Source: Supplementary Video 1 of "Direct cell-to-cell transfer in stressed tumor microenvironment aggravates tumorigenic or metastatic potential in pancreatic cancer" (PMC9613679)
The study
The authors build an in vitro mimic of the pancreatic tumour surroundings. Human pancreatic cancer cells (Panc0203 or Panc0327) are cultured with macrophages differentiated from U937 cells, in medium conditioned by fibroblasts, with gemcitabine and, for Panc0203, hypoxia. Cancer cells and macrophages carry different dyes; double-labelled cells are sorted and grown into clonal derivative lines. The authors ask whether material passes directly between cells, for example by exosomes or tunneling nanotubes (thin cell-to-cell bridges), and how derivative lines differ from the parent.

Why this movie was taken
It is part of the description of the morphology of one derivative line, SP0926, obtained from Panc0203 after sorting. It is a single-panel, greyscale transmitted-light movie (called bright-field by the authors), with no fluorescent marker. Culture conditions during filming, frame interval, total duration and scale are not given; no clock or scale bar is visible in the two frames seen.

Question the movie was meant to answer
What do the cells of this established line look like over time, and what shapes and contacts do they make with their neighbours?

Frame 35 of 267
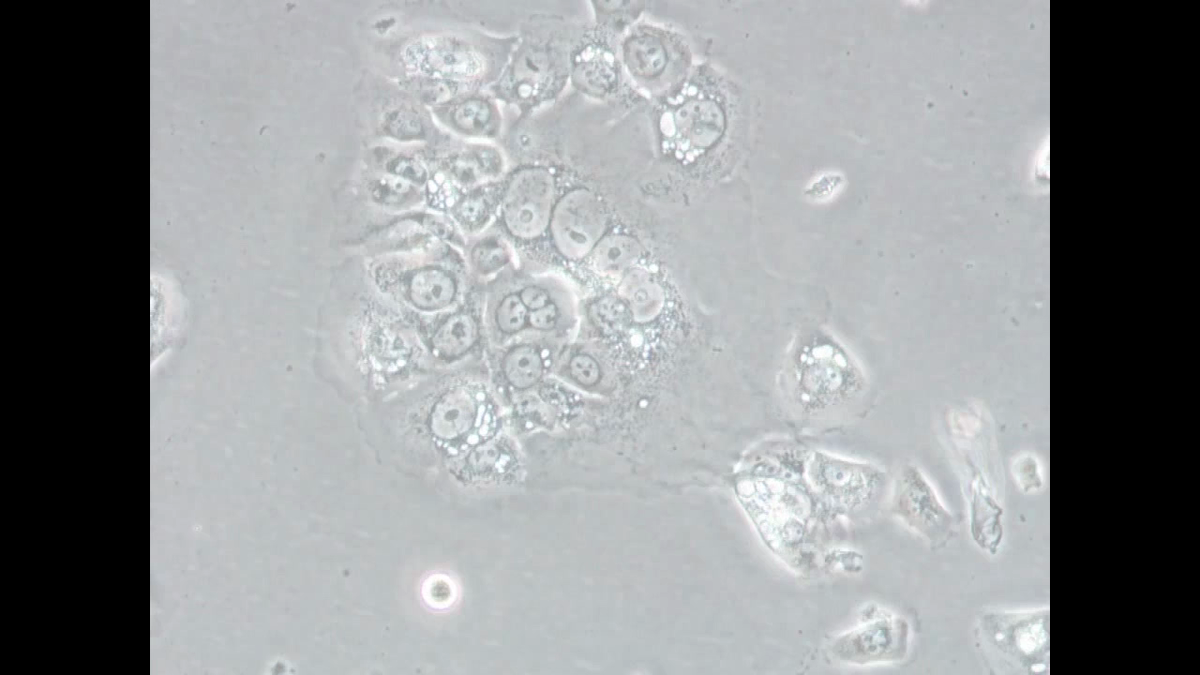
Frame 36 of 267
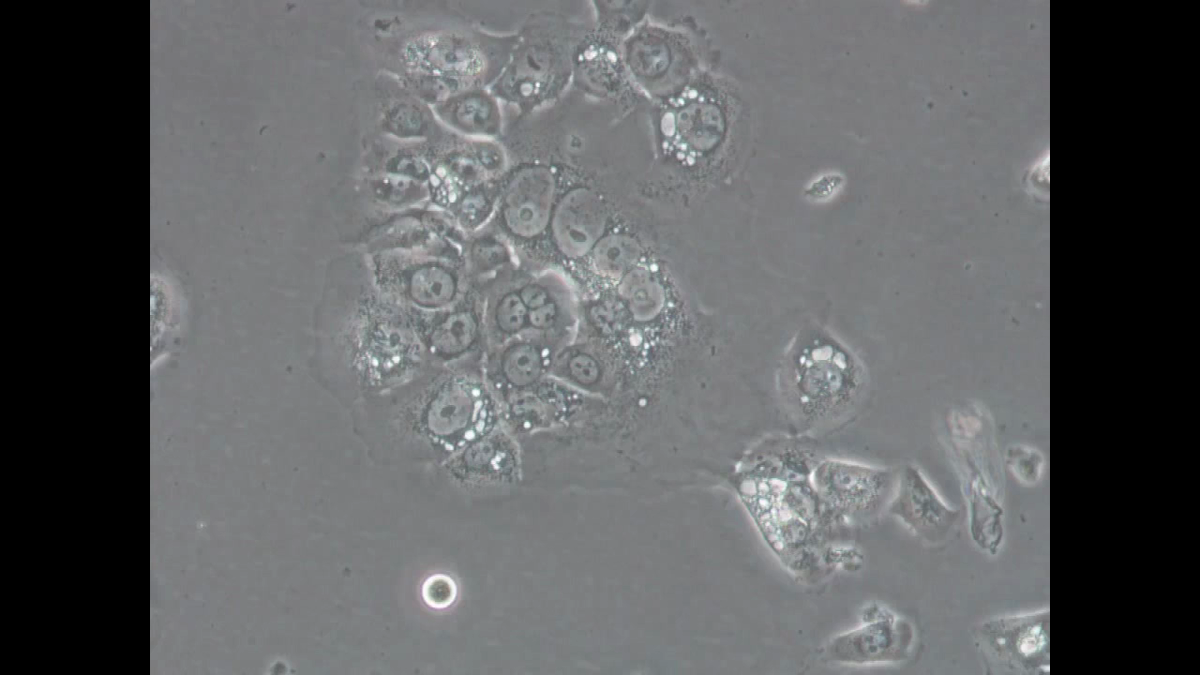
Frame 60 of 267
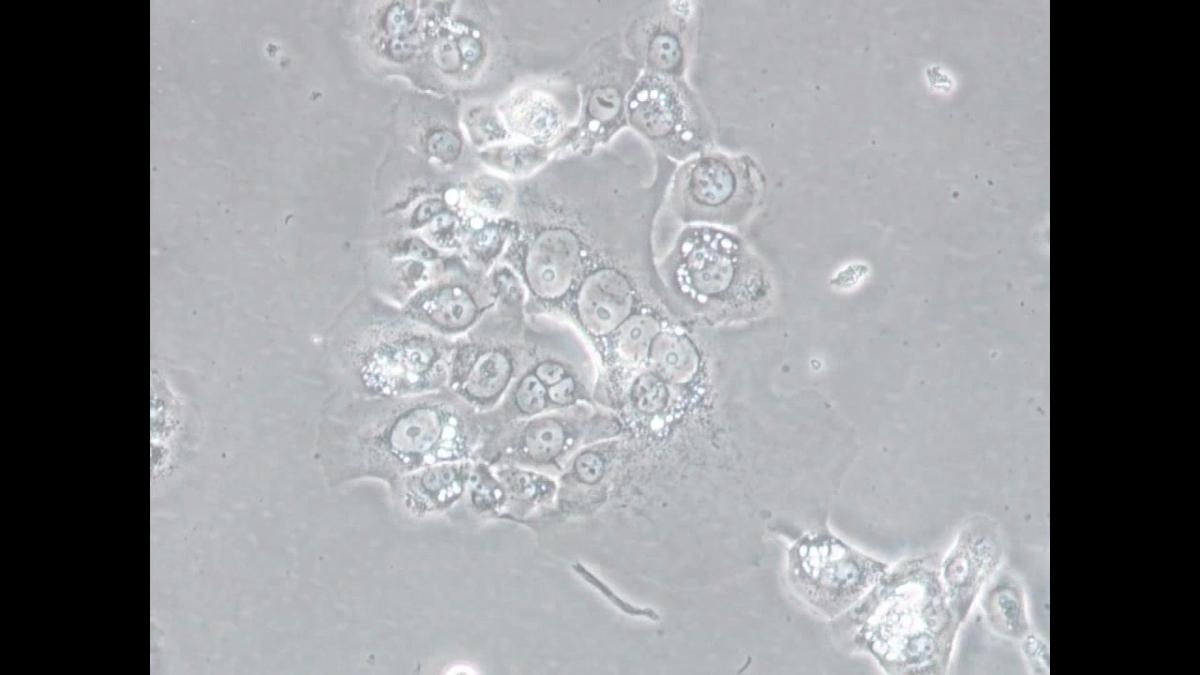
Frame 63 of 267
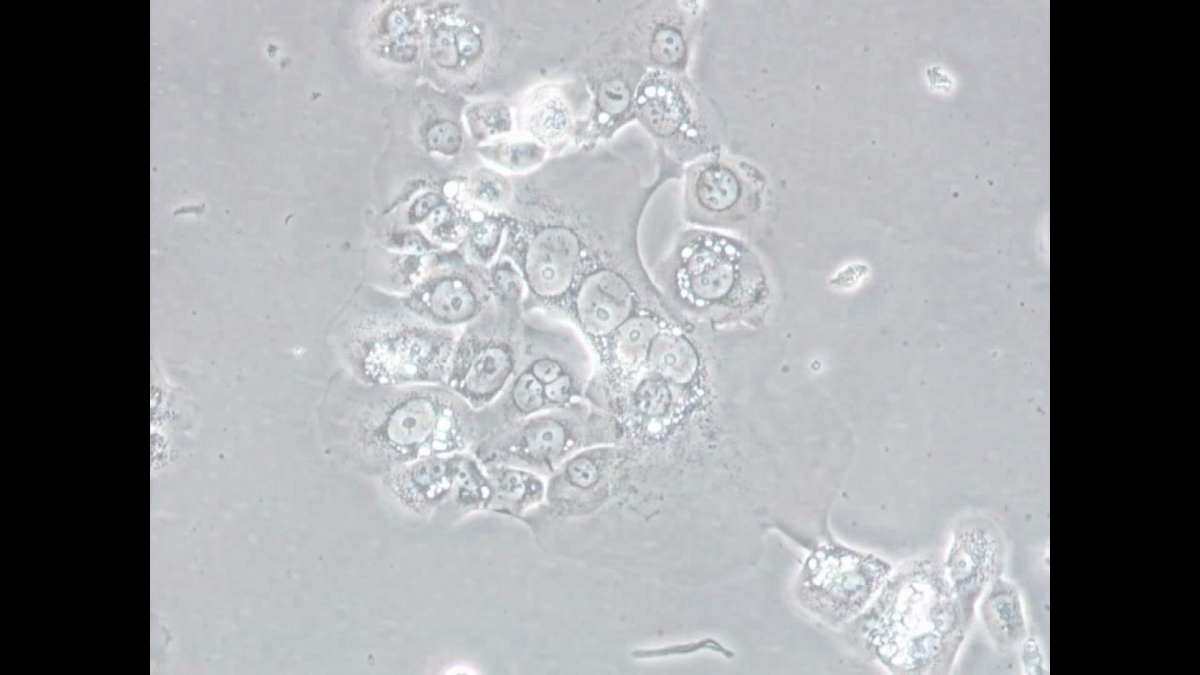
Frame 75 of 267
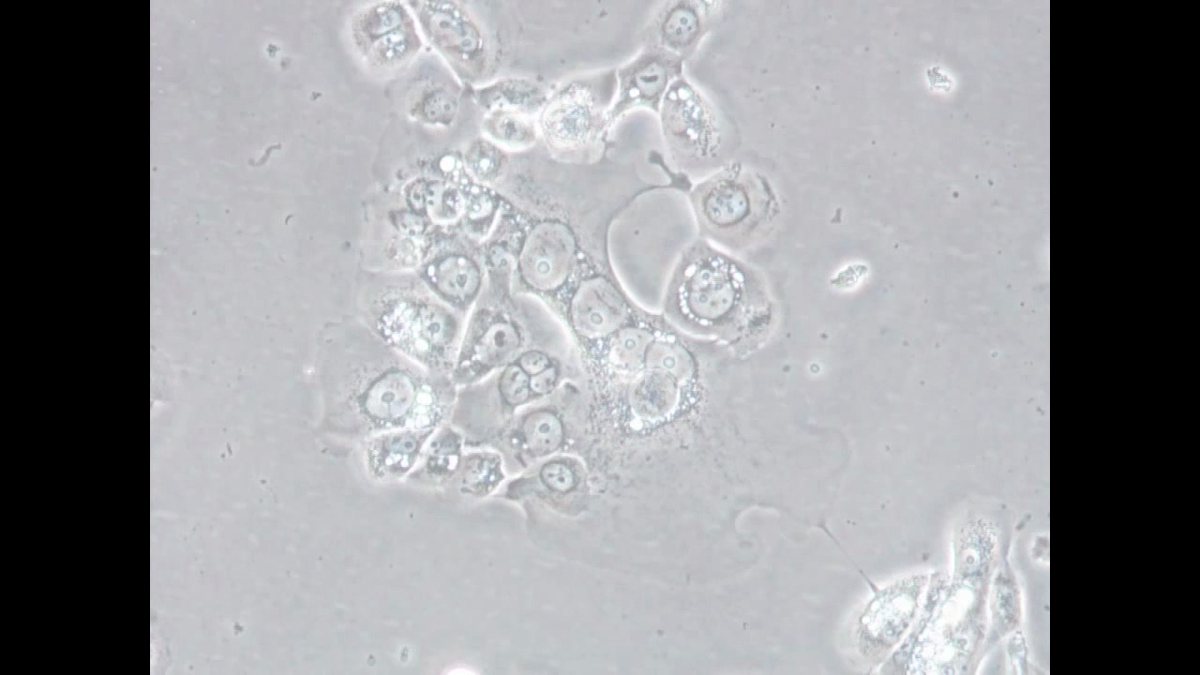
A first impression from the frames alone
A cell lodged on or in the multinucleate giant cell rounds, waits, splits in place, and its two products never respread or leave. Seen: the small cell's nucleus comes to lie among the giant cell's granules by about 33. The nuclear outline is lost at 72-73. One dark centre in a bright rim persists for about 60 frames, a cleft appears at about 137-142, and two dark centres share one widening halo to the end. Internal contrast: the bright cell beside the giant cell had split by 3, and its two bodies had respread by about 10 and 19, whereas this pair stays rounded for about 125 frames after the split. Established: cell-in-cell structures occur in pancreatic cancer (PMC7452867), and inner cells can enter mitosis (PMC7563411). In mitosis-driven entry, cells go in during or just after division (PMC5505699); here overlap preceded rounding. Inference: the host may have captured a spread neighbour, which then divided within a confining vacuole. This is a possible route to mixed genomes in a line selected for double labelling. Death with fragmentation, or a cell sitting on top, remains possible.

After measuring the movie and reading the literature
Cell divides inside a giant cancer cell's outline
In one film, one small pancreatic cancer cell slips among a giant cell's granules, rounds up and splits in two there, and the pair is still rounded at the end, but the film cannot show whether it was truly swallowed or why the division was slow.

What cannot be tested comes first. This is one event in one single-plane film without membrane or DNA marker and with no stated frame interval, so enclosure, the content of the two bodies and the cause of the timing are all open.

The event the first reader described is nevertheless in the pixels. Beside a giant cell with several large pale nuclei lies a smaller cell with a darker nucleus. Between frames 24 and 32 this nucleus comes to lie among the giant cell's granules. A crescent of separate cytoplasm appears from about 64, the nuclear outline vanishes at 72-73, and a smooth sphere forms, against which the host nucleus looks concave. For about 62 frames there is one dark centre, with a plate-like bar in some frames late in the wait. The body lengthens at 135-138 and two dark bodies stand apart by 140-142. The pair remains to the end, turning slowly, in a bright zone too saturated to read as a vacuole. I read this as mitosis of a separate cell (about 80%), but the final cores are small and unequal, and later death is possible.

Whether the cell is inside is close to even. While it moved 36 px, a host granule stayed 26-32 px away, yet its distance to a host nucleus fell from 51 to 36 px. A cell above or below the host could do the same.

The idea that confinement slowed the division and kept the products round is not supported. One early division had both products flat by about frame 20, but in the least uniform part of the film. Against it, a neighbour outside the granular zone carried a plate-like bar for about 65 frames and rebuilt one large nucleus without dividing, and two other cells stayed round for over 100 frames without being part of this event. Slow mitosis may belong to the line or to the filming; three comparison cells cannot say which.

The source paper uses the film for vacuolated cells and thin bridges. The figures viewed show bulky regions and one labelled syncytium, not this sequence. A link to mixed genomes is speculation: the line's STR profile matches its parent.

The nearest paper opened already reports inner cells in mitosis in adherent pancreatic cells; mitosis-driven entry is also known. What remains is one continuous record with overlap first and division later: a plausible new case of a known kind.

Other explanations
Position: 1) cell above or below the giant cell, not enclosed, about 45%. For: no z information, halo, changing distance to the host nucleus. Against: host nucleus looks indented, granules rim the sphere. 2) Own or fused nucleus of the giant cell, about 5-10%. For: no separate outline seen at about 33-60. Against: nucleus seen outside first, separate crescent, cleavage.
Nature of the split: 3) death with fragmentation, about 15%. For: small, unequal cores (289 and 168 px), no respreading, bright zone widening. Against: outline loss, plate-like bar, elongation, exactly two bodies, axis still turning between 186 and 252. Death of the daughters after division stays open.
Timing: 4) slow or failing mitosis across this culture, or decline of the culture, about 60% as main cause. For: neighbour without division, two other long-rounded cells, registered frame-to-frame correlation rising from about 0.7 to 0.94. Against: 1 early division whose 2 products flattened in under 20 frames, in a stretch of unstable exposure and unknown spacing.

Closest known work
Nearest: PMC7563411 (opened), review with BxPC-3 pancreatic cells: inner cells can divide in the host, an inner cell in metaphase is shown, about 80% of inner cells not degenerating, spontaneous in adherent culture. Same: adherent pancreatic cancer cells, mitosis of an inner cell. Left as new: only a continuous record of one cell, in another line, with a multinucleate partner, overlap first and division later.
PMC5505699 (opened): in adherent cells entry occurs during or shortly after mitosis; here overlap came about 40 frames before nuclear outline loss.
PMC5624876 (opened): time-lapse of entosis in adherent MCF7; 9 of 13 inner cells degraded, 4 exited.
PMC7452867 (opened): entotic figures in pancreatic tumours, mitotic cells excluded.
PMC9632905 (opened): senescent breast tumour cells overtop and engulf neighbours; no inner division in passages read.
PMC12524069 (opened): BxPC3 and MCF7 entosis; no inner division in passages read.
PMC7423972, PMC3382600 (abstracts only): confinement disturbs mitosis.

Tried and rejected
Automatic segmentation of the bright body before frame 159 was unstable and is not used. Bright-zone area as vacuole size: rejected, pixels saturate. Splices or drift as the cause: rejected, one field jump at 43 precedes rounding and division, which run smoothly. Second movie as a test: not usable. Confinement as the cause of slow mitosis or of no respreading: not supported by the comparison cells.

